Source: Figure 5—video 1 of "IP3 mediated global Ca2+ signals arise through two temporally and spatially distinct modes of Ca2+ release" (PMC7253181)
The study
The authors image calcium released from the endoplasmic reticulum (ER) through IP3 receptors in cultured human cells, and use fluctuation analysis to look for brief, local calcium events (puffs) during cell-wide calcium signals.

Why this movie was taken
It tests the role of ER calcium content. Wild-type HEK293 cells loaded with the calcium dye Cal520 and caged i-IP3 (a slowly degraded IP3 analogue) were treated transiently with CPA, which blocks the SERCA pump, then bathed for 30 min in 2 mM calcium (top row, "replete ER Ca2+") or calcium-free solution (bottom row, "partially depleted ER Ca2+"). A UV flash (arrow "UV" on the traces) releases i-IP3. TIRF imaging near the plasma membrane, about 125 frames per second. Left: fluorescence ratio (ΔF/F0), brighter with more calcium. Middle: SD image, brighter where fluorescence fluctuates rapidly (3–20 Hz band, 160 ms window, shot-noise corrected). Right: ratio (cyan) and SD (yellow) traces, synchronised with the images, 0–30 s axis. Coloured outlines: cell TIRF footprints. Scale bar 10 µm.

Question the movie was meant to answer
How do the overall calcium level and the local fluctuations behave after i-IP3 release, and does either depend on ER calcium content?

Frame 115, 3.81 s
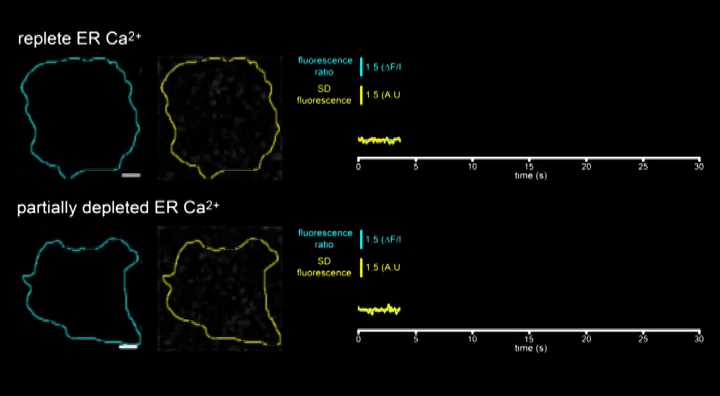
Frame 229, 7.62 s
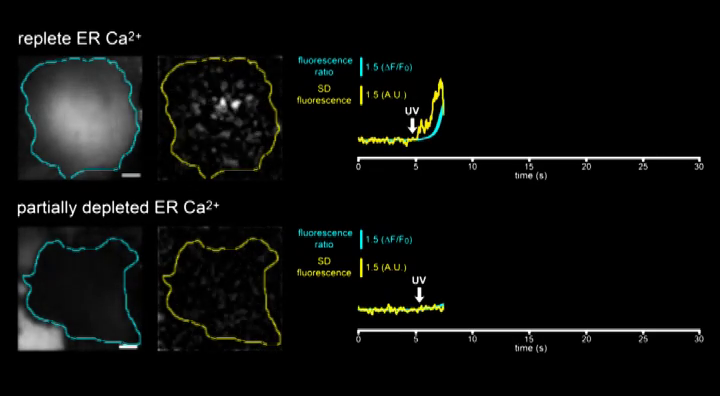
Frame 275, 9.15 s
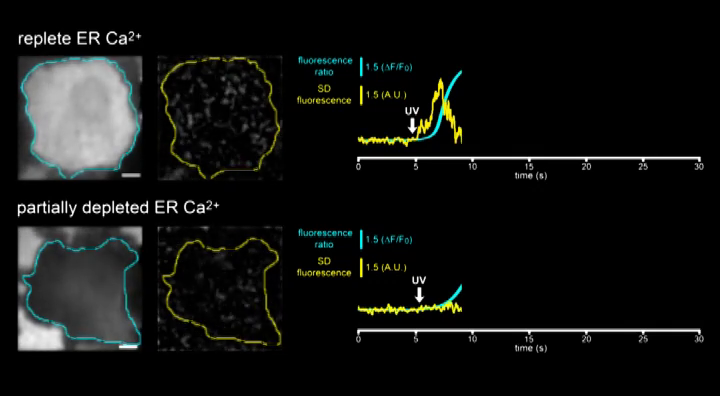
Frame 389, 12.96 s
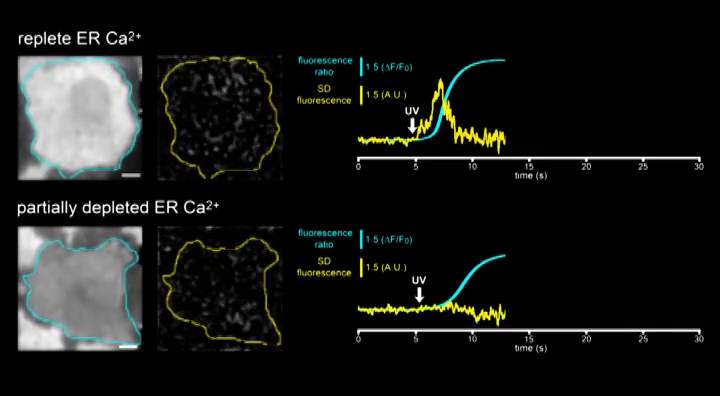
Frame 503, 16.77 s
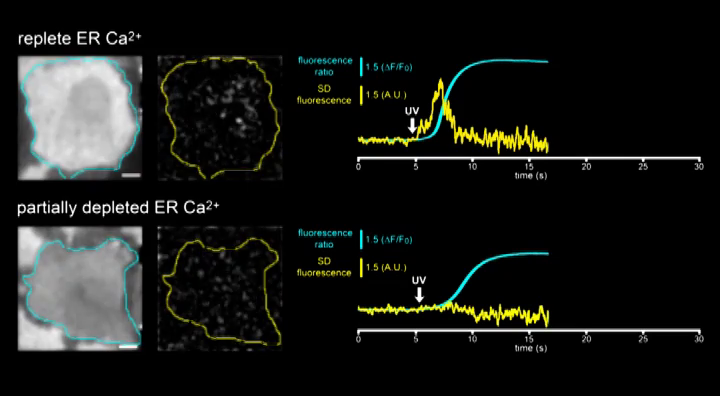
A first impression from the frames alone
Puff-like flicker ends while overall calcium is still rising. Seen: SD rises about half a second after UV, peaks near 7.2 s when the ratio is about a third of its crest, and is near baseline by about 9 s. The ratio keeps climbing until about 13 s. Inference: much of the calcium reaches the cytosol by a release mode with little 3-20 Hz fluctuation, such as dispersed or unsynchronised IP3 receptor openings, while clustered release shuts down. The switch falls near the steepest part of the rise, so whatever ends the puffs does not end release. Falling ER load, calcium inhibition of clusters and loss of dye sensitivity remain possible causes.

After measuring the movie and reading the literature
Calcium puffs fade before overall calcium peaks
In a stimulated human cell the brief local calcium bursts fade while the cell-wide calcium level is still climbing, which points to a smoother, quieter release of calcium; this is already the main published conclusion of the source paper.

First, what is missing or contrary. ER calcium cannot be measured from these movies, so why puffs fade is untested here. The fade is also not always complete: SD falls below a fifth of its peak before the calcium crest in 3 of 6 cells, and a slow-rising cell still has about two-thirds of its flicker at crest. In the depleted cell the SD trace goes 4-7 px negative, so faint flicker could be hidden. One of six depleted cells in Figure 5F had strong puffing.

Within those limits the observation holds. In the replete cell flicker begins within about a second of UV, peaks at 7.2 s with overall calcium at 31% of crest, and is below a fifth of peak by 8.5 s with calcium at 77%; calcium then climbs for about four more seconds. The steepest rise coincides with the flicker peak, as the reader noted. The images agree: hot spots become fine speckle while the ratio image brightens without clipping. One correction: about 7% of the flicker remains at 9-10 s.

Across the films, flicker peaks before the calcium crest in 6 of 6 cells and has halved before it in 5 of 6. Ionomycin in cells lacking IP3 receptors raises calcium with a flat flicker trace, and an unstimulated cell shows no flurry.

Falling flicker alone does not prove another release mode. The strongest evidence in this movie is its other row: a partly depleted cell reaches 71% of the replete crest with no flurry above noise. My flux estimate, using the paper's removal rate, puts about half of the release up to the crest after the flurry has faded, but the value runs from 22 to 59% with the removal rate. The paper adds a low-affinity dye, EGTA and prior calcium jumps, a second, spatial fluctuation measure in eight cells, light-sheet imaging, single-isoform cells and flux analysis. Saturation and diffusion are therefore unlikely. Store loss is the authors' preferred cause and the most likely one, but later work calls the luminal evidence conflicting, and the paper leaves open whether clustered receptors switch to continuous opening.

Figure 5C plots this same cell, and title and abstract state the conclusion. The nearest paper is the source itself. Nothing is left as new: correct, supported for moderate and strong stimuli, and already published.

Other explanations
(1) Dye saturation hides puffs, about 4% as main cause. Against: fluo8L, mean of 11 cells, same decline; ionomycin maximum ΔF/F0 about 19 versus about 7 (a check plots F/F0); SD falls from ΔF/F0 about 2; single-isoform R2 cells keep flicker to higher fluorescence than wild type while R1 cells lose it at lower, so no fixed fluorescence ceiling. For: some compression of Cal520 is expected. (2) Late rise is diffusion or slow equilibration, about 3%. Against: about 4 s from SD fall to crest versus the authors' 0.3 s for 5 µm; light-sheet centre and edge behave alike. (3) Cytosolic calcium inhibits clusters, about 15%. Against: Fig 4. For: in the normalised SD-versus-calcium plots the fast, medium and slow curves overlie, which is also what a cytosolic cause would give. (4) Clusters stay open or overlap so that band-limited SD falls, about 10%. For: the authors leave a pulsatile-to-continuous switch open. Against: depleted cells show no flurry at any time. (5) Shot-noise over-subtraction: real but small (at most about 7 px in the depleted cell), cannot make a 55 px fall; spatial SD, a second method, falls the same way in the mean of 8 cells. About 1% as main cause.

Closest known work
Nearest: PMC7253181 (opened; the source): same cell, same observation, same two-mode explanation. Left as new: nothing. PMC7259957 (opened at passages): annexin A1 in the ER lumen inhibits IP3 receptors at high luminal calcium; knock-down gives more and larger puffs. Related to luminal control, but does not show flicker ending during a global rise in the passages read, and its sign (high luminal calcium inhibits) differs from simple store-loss termination. PMC9971896 (opened at passages): individual puffs end partly by IP3 dissociation; calls the role of puffs in global signals unresolved and luminal evidence conflicting. Seen only as search abstracts: PMC6127726, PMC5702060, PMC8302619, PMC3364945, PMC4002475.

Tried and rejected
Display saturation and duplicate frames: none found. A check baseline noise was inflated by axis labels; redone in a check. A check used wrong axis origins for carbachol and Fig 2 cells; replaced by a check. A check values for the replete cell and both flux estimates were invalid (axis origin caught bright image pixels; label pixels entered the baseline) and were replaced by; its other five cells agree with a check. In the fast cell the ratio at SD peak is 16% or 34% of crest depending on smoothing, because the rise is steep at plot resolution. Continued weak puffing below the noise after 10 s cannot be excluded.

